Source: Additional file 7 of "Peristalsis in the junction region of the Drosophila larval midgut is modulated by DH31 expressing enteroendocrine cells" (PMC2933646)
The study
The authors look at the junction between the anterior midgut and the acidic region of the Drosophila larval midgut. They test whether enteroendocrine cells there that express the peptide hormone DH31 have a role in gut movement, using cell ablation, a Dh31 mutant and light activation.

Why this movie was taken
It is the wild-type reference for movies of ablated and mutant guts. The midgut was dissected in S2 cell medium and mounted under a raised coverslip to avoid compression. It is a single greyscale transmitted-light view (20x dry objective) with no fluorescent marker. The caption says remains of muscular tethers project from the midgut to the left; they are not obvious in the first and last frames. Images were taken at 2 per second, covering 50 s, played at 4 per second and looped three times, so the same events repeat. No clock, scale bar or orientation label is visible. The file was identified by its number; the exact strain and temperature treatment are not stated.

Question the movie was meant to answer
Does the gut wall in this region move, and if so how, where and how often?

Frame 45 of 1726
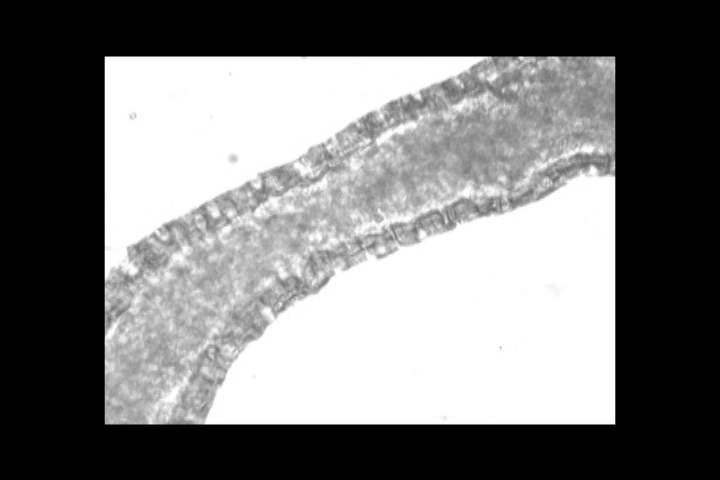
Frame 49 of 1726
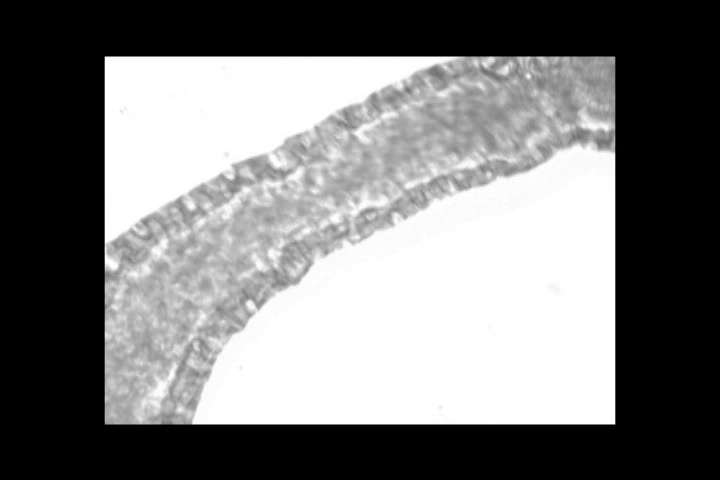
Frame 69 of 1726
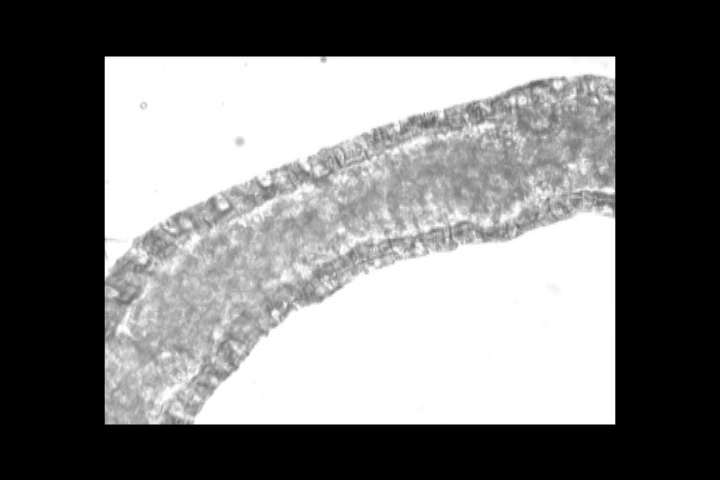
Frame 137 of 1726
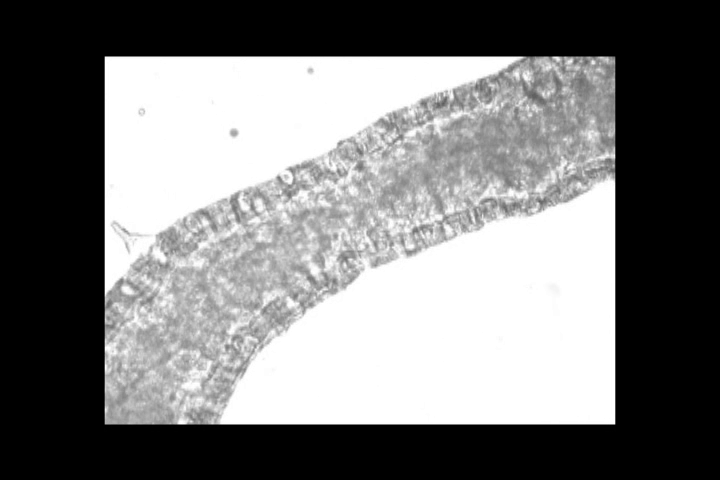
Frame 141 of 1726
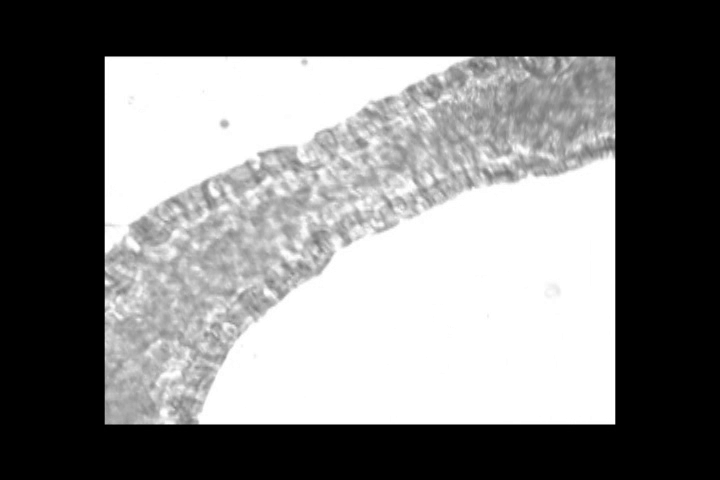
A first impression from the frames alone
The bodily pull is directed toward the tether side, so a living tether remnant could be doing the pulling. After each of the first five squeezes the segment swings toward its convex side and the bend, the side that carries the forked stub (clear at frames 102-135). A separate fine, straight strand also seems to leave the convex wall nearby (frames 85, 141, 169, 186, 270, 304) and runs to the edge of the view. The notes blame longitudinal gut muscle or neighbouring loops. Tethers are themselves muscles, so a remnant still stuck outside the view could contract or act as a guy-line that sets the direction of the swing. The caption calls them remains, and the stub moves with the tissue, so this is a guess about the second strand in particular.

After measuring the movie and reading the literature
The supposed guy-line is a cut tether stump
In one dissected fly-larva gut that lurches sideways six times in 50 seconds, the thin strand suspected of pulling it turns out to be one root of a short, cut muscle stump that ends freely where its tip can be seen, so it is very unlikely to be doing the pulling.

What could not be tested comes first: the tether stub is out of view at the peak of all six strokes, and nobody cut it. This is one gut and one 50 s loop.

The movement is real. In this wild-type larval midgut the bent junction region lurches toward its outer, tether-bearing side in 6 of 6 strokes, by about 40-100 px against a gut width of 130-150 px. Fixed dirt does not move. The first reader counted five; the caption also counts six contractions. One excursion near frames 97-115 goes the other way. Squeeze and swing overlap, so their order is open.

The proposed puller is not supported. The fine strand is not a second tether: it runs from the wall into the forked stub as its upper root. In five re-examined frames where it seems to leave the view, the wall is just 15-36 px from the border, no longer than that root. The stub is visible in about 10 distinct images and its blunt end is clear in about 8, including just before strokes 2 and 4. Before the other four the border cuts it. It shifts with the wall within about 6 px. The middle of the segment moves more than the attachment zone in 6 of 6 strokes, although on the convex edge the difference is negligible in stroke 2, and this test is weak.

Some evidence points the other way. Early wall motion is mostly leftward, along the strand. The ablated gut (S8), which carries a stump, slides once toward the stump side, about 78 px, at up to 18 px per image. The stump is then hidden, and the caption blames motility further down the intestine. Neither S8 nor the Dh31 mutant gut (S9), which has a long curved strand, shows repeated strokes. Both lack normal DH31 signalling, so they show only that a remnant is not sufficient for strokes.

The paper says tethers are usually destroyed by dissection and that a severed remnant branches into gut muscle; it suggests mechanical signalling by intact tethers. Later work identifies them as TARM T2 muscles joining gut to body wall.

My reading of the cause is inference: gut-wall muscle bends and shortens an already curved tube, perhaps helped by drag from loops out of view. Convex side and tether side coincide, so direction cannot implicate the tether. A hidden second tether remains possible at about 4-5%. A real movement, an unsupported cause, low interest.

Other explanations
1. Active pull by the visible stub or strand (about 3%). For: early wall motion is mostly leftward, along the strand: (-27,-1) at 247-253, (-30,-3) at 367-373; the free end is unseen before 4 of 6 strokes. Against: free end before the other 2; no separate strand; mid convex patch moves slightly more, (-33,-7) and (-36,-5).
2. A second tether attached out of view or focus (about 5%). For: tethers are paired; stub region leaves view at peaks; saturated background. Against: none seen; tethers typically destroyed in dissection.
3. Towing by gut outside the field (contributor about 50%, main cause about 20%). For: coherent translation; S8 slides about 78 px, attributed in its caption to 'gut motility further down the intestine'. Against: no repeated strokes in S8 or S9.
4. Drift, edit or focus jump as cause of strokes (below 2%): fixed dirt stays put.

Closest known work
PMC2933646 (opened): nearest; same movie, tethers and six contractions, suggests mechanical coupling by intact tethers; no claim that remnants move the dissected gut.
PMC11584180 (opened): re-identifies the junction tethers as TARM T2 muscles joining gut to larval epidermis, attached to longitudinal gut muscle at the loop, lost in dissection, present in Dh31 mutants; also reports strong contraction waves in dissected Dh31 mutant guts. No test of tether pull.
PMC10822924 (opened): review; TARMs very deformable, possibly passively deformed, position the viscera; concerns intact animals. Bataillé et al. 2020 is cited there; not opened.
PMC6138423 (opened): DH31 drives longitudinal visceral muscle contraction in adult midgut, described as distinct from peristalsis; only indirect support for gut-wall muscle here.
Left as new: nothing beyond the check that this stub is free and its 'second strand' is a root.

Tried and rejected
Independent anchored strand: rejected. Stage drift: rejected. Gut width to time squeeze against swing: too noisy across focus changes. Patch tracking on the right concave edge slides along it or hits the search limit, not used. Background specks for medium flow: lost during strokes, no conclusion. Loop 2 stroke 1 gave smaller numbers because sampled at another phase; not independent. S9 step of 22 px at frame 361 is a loop boundary. AGAINST MY EARLIER DRAFT: S8 does move toward its stump side, 18 and 16 px per image at 475-487, about 78 px in all; the stump is then rolled out of sight, so it cannot be tested.

